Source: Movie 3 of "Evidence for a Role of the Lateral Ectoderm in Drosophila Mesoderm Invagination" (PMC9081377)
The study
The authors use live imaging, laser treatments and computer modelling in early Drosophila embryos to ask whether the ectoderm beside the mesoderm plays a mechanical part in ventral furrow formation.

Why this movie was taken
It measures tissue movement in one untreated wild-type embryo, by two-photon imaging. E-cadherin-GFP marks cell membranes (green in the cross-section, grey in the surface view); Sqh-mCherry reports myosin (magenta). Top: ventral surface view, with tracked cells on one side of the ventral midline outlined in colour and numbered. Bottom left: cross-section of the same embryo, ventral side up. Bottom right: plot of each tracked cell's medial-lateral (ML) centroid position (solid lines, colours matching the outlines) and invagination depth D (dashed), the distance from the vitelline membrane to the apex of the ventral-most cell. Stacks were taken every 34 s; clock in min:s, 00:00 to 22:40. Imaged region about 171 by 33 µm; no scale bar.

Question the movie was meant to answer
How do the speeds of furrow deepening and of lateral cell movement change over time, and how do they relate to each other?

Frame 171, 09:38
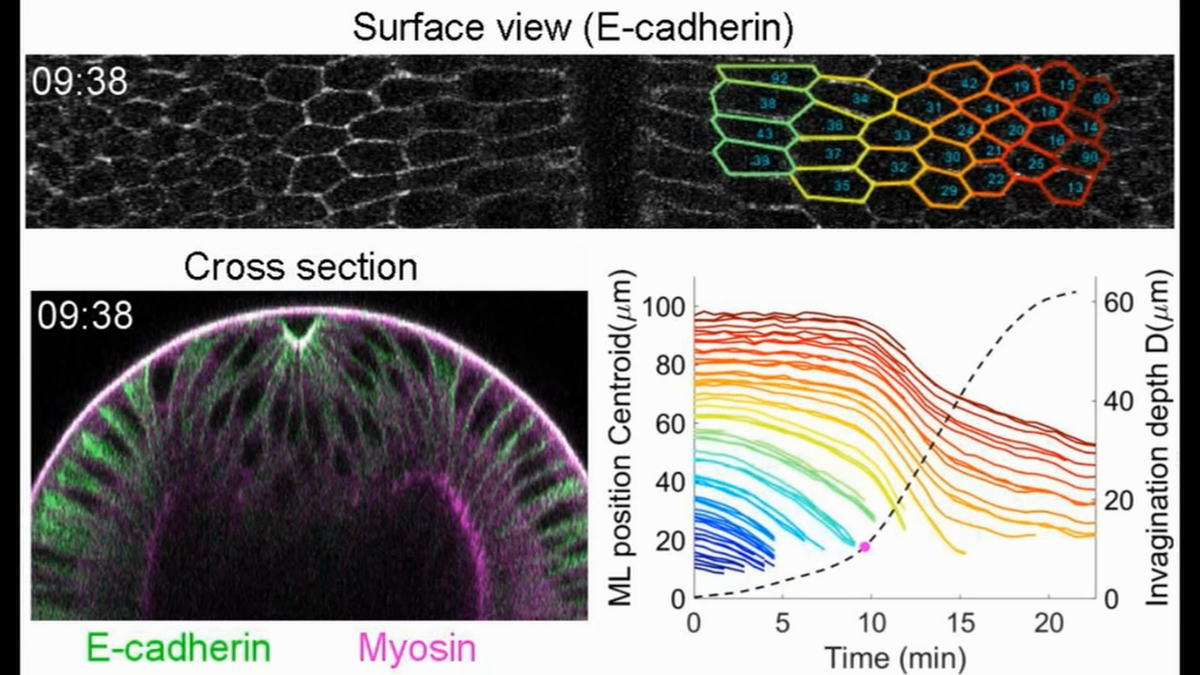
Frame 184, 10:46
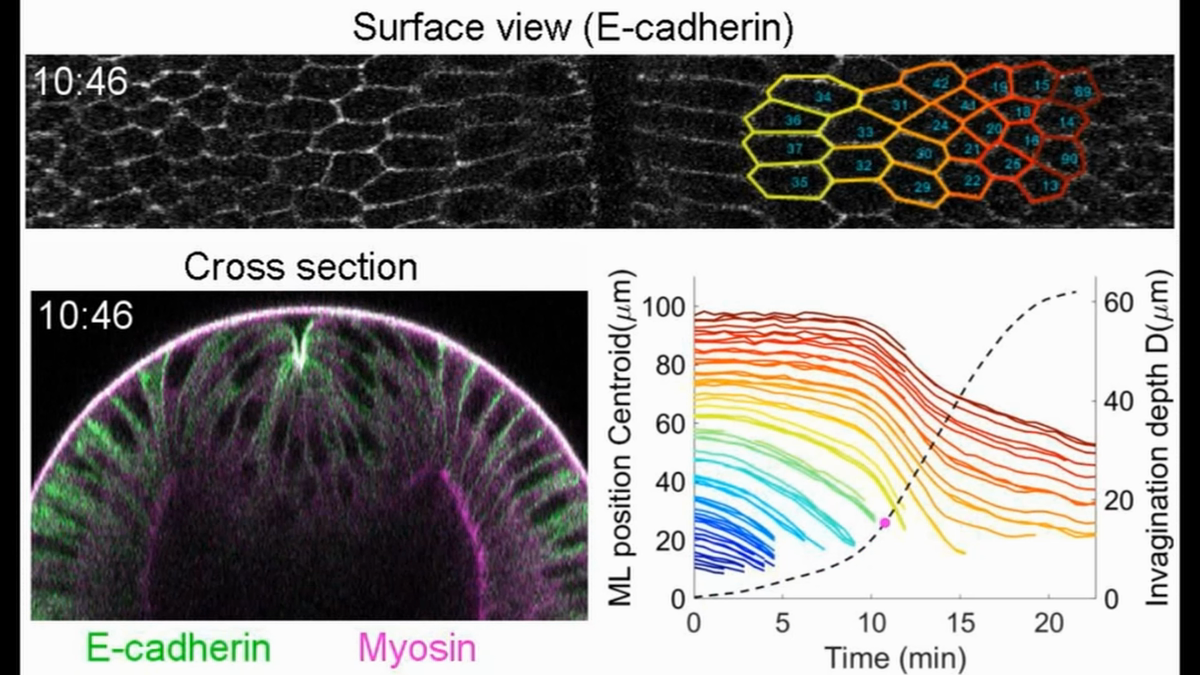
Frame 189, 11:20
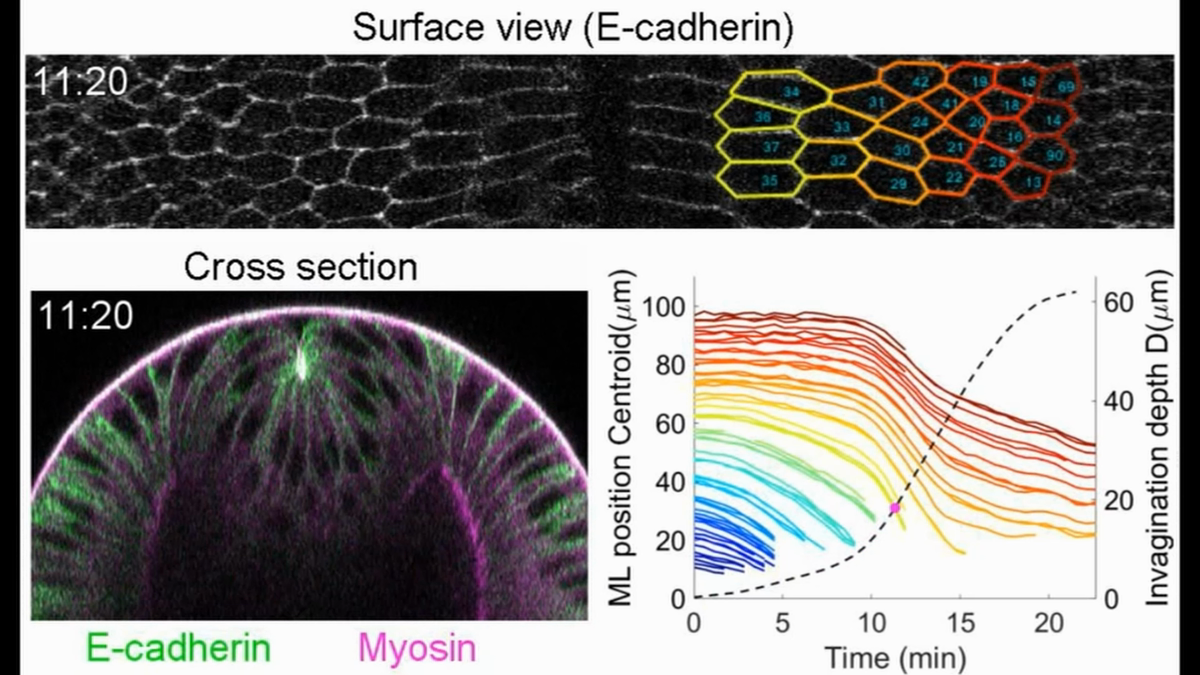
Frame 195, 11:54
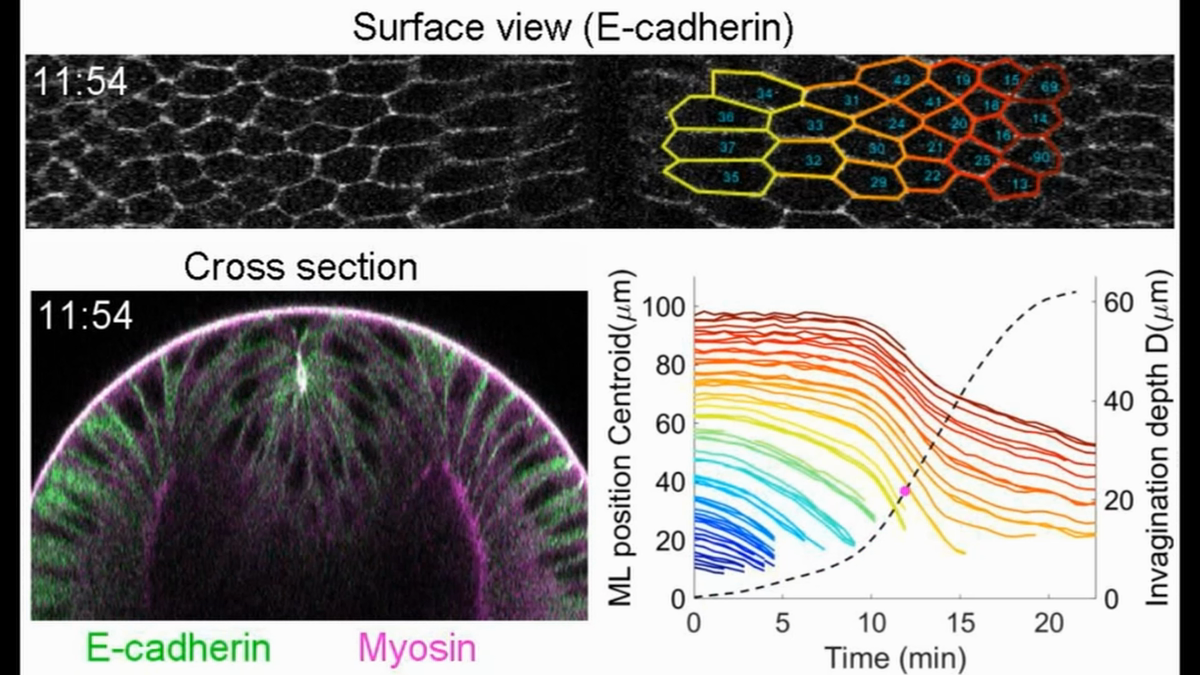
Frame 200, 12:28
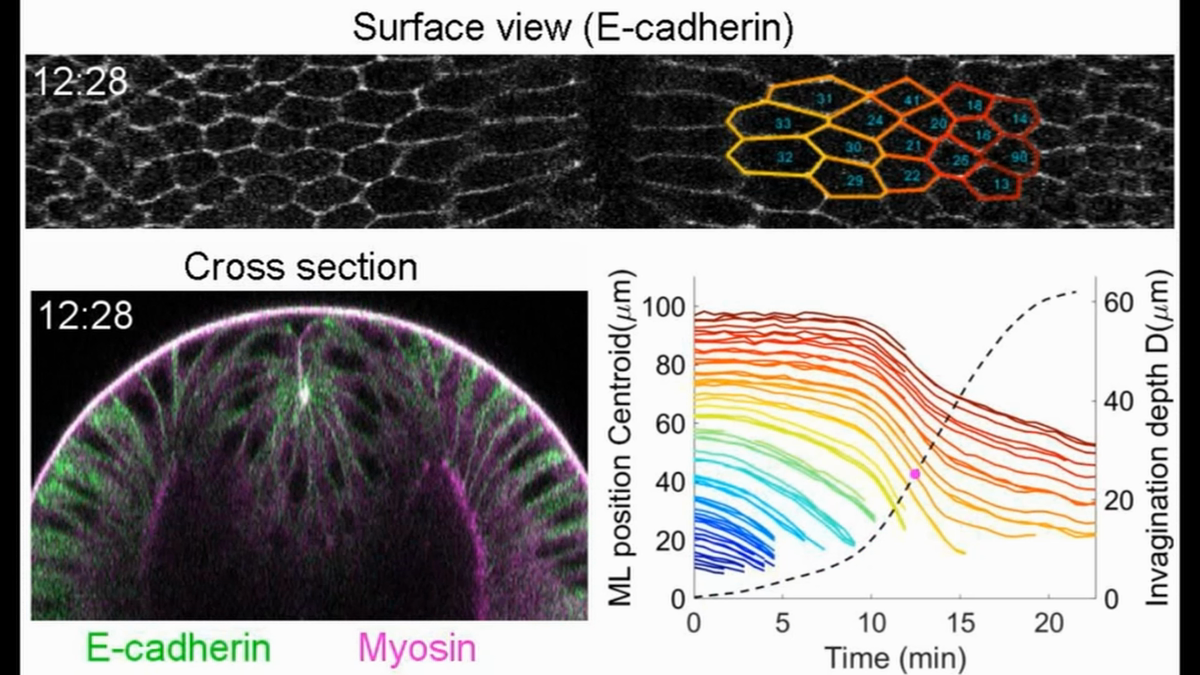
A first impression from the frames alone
The apical path from ectoderm to furrow tip keeps lengthening after the ectoderm slows, so internalized walls must stretch or gain surface. Seen in the plot (approximate): for an outer row that stays tracked, medial-lateral position plus D is about 92 µm at the start, about 100 at 10 min, 104 at 12.5 min, 109 at 15 min and 116 at 17.5 min. It then levels off and may fall slightly by 22 min. Between 14:44 and 19:16, D gains about 20 µm while the inner tracked rows supply only about 8 µm. Inference: mesoderm shortening along the cell height cannot by itself supply this apical contour. The neck or furrow apices must extend along the depth axis, or tissue must enter along the anterior-posterior axis. The tracked patch hardly stretches after about 15:52, so the extra length probably lies in the neck and furrow. My notes attributed late deepening to shortening and folding and missed this surface budget.

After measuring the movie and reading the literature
Furrow lining lengthens late, after outside tissue stretches
In one fly embryo folding its future muscle tissue inward, the outer cell surface first lengthens by stretching of cells still outside, and then, from about 14 minutes, the untracked part near and inside the fold lengthens by about 8 to 12 micrometres more than the inflow of outside tissue supplies.

When the ventral furrow closes, every micrometre of apical surface between an outside cell and the furrow tip must come from somewhere. I rebuilt that budget for the one embryo shown. Three needed tests could not be run: following internal apices in 3D, a second embryo, and internal AP flow. What lengthens inside, and why, is therefore untested.

The surface view matches the plotted positions at 5.24 px/µm and appears unrolled (unrolling inferred), so position plus depth approximates the half-contour of a closed slit. Depth from the plotted marker agrees with the tip in the image.

The observation holds. From an outer row starting at 92 µm, the path reaches 101 µm at 10 min, 106 at 14.7 and 116.5 at 19.3, then falls by about 4 µm. Splitting at the innermost row that stays tracked is more telling. Until 14.7 min the medial part stays at 69-74 µm while the tracked patch stretches from 21 to 35 µm. The patch then stops and the medial part grows from 71 to 83 µm. Depth gains 20.3 µm while that row advances 8.5. All five tip definitions leave a deficit, 7.7-11.8 µm. Inner inflow is about 8 µm on both sides, but depth is shared, so this is not a second embryo. Part of the gain recovers a dip of about 5 µm between 8.5 and 13.6 min. Closing of the lip would make the uncorrected gain too small; a hidden bulb at the tip would make it too large by up to 2-3 µm.

Two of two readable rows about to enter were already stretched more than twofold relative to the reference row. Neck stretching, re-expansion of constricted apices, or unfolding of apices hidden in the bright tip all fit; the wall gave no landmarks. Surface AP spacing does not narrow in two usable pairs; later AP stretch with ML narrowing fits germband extension. The reader's claim that shortening cannot supply the contour is too strong, because shorter cells at constant volume must widen.

Fig. 6D plots both curves, used for simultaneous acceleration. The paper's ectodermal shortening fits the first stage; in its model most constricted apices stay small. Flank and ectoderm stretch are known. The nearest result is Guo 2022, where side constricting cells relax apically as the furrow deepens, but after myosin inhibition. What is left as new is the timed split in one untreated embryo: a quantitative extension of known behaviour.

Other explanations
1. Geometry (ML + D is not the contour), 10-15%. An open lip makes the sum overestimate; by eye the V at 13 min is about 11 µm wide and 8 deep, about 4 µm too much, shrinking as the lip closes, so correction raises the late gain. Flat-floor width cancels. A bulb wider than the slit is limited by bright-tip width (about 6 µm at 14.7 min, 2.5 at 19.3), up to 2-3 µm per side, and would reduce the gain.
2. Tip definition: tested; gain 7.7-11.8 µm. 5%.
3. Apices crumpled inside the bright, near-saturated tip, later unfolding without stretch: not excluded; 20%, overlaps with re-expansion.
4. AP inflow of internal mesoderm into this section: no surface AP narrowing in 2 pairs from 14.7 to 17.6 min while B+D gains 7.6 µm; inside not visible; 15%.
5. Germband extension bringing tissue ventrally: already counted as row B inflow. The later A-B narrowing with AP stretch from about 18 min fits its onset and ends the total gain.
6. The section does not follow the same cells: strips drift along AP by about 6-10 px (right) and 19-25 px (left) by 19.3 min, i.e. about 1-5 µm; effect on D not measured.

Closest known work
Nearest: PMC8896829 Guo 2022 (opened, passages and the section on Fig. 5): flanking cells are apically stretched during constriction; after acute myosin inhibition in late embryos, side constricting cells relax apically while mid cells shorten and the furrow deepens. Same ingredients; differs in being perturbed, a 2.2-min window, and no contour budget to closure.
PMC9081377 (source, opened): same tracks and D, no budget.
PMC11081494 (opened, passages): ectoderm stretches in DV and gains area during invagination, then shrinks in DV; covers stage 1 and the late A-B narrowing.
PMC4846315 Rauzi 2015 (opened, passages): peripheral mesoderm elongates in phase 1; lateral ectoderm moves as a compact cohort in phase 2. Here the patch between rows A and B lengthens 1.7-fold, but part of it may be close to the mesoderm border.
PMC9187723 (opened, passages): cells beyond three radii from the midline stretch in DV and gain area, early.
PMC3325263 Conte 2012 (opened, passages): mesoderm shortening, thickness and furrow height; no apical contour in passages read.
PMC7054018 review (opened, passages): shortening with basal expansion.
Not opened, from memory only: Polyakov 2014, Bhide 2021, Khan 2014; they may hold late apical areas.
Left as new: only the timed split of the apical path in an untreated embryo, with the late gain medial to the tracked tissue.

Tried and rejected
Measurements against or weakening the reading: bounding-box tip gives the smallest gain, 7.7 µm; the outer left patch moves in by 11.7 µm, leaving an outer deficit of only 8.6 µm on that side; B+D falls by about 5 µm from 8.5 to 13.6 min, so part of the late gain is recovery of that dip, and its excess over the starting 71.4 µm is 11-12 µm by D; B+peak and B+edge also dip by 4-5 µm. Total A+D falls by about 4 µm after 19.3 min. Bright-tip shrinkage coincides with peak intensity falling from 251 to 144.
Dropped: wall kymograph, no trackable landmarks; row C averages, its AP spacing and some early spacings in a check, mis-tracked; early strip tracking, low correlation 0.24-0.55. Late strips had minimum correlation 0.51-0.58 right and 0.67-0.70 left.
Searches for a published late contour budget found none; the search covers only open titles and abstracts.

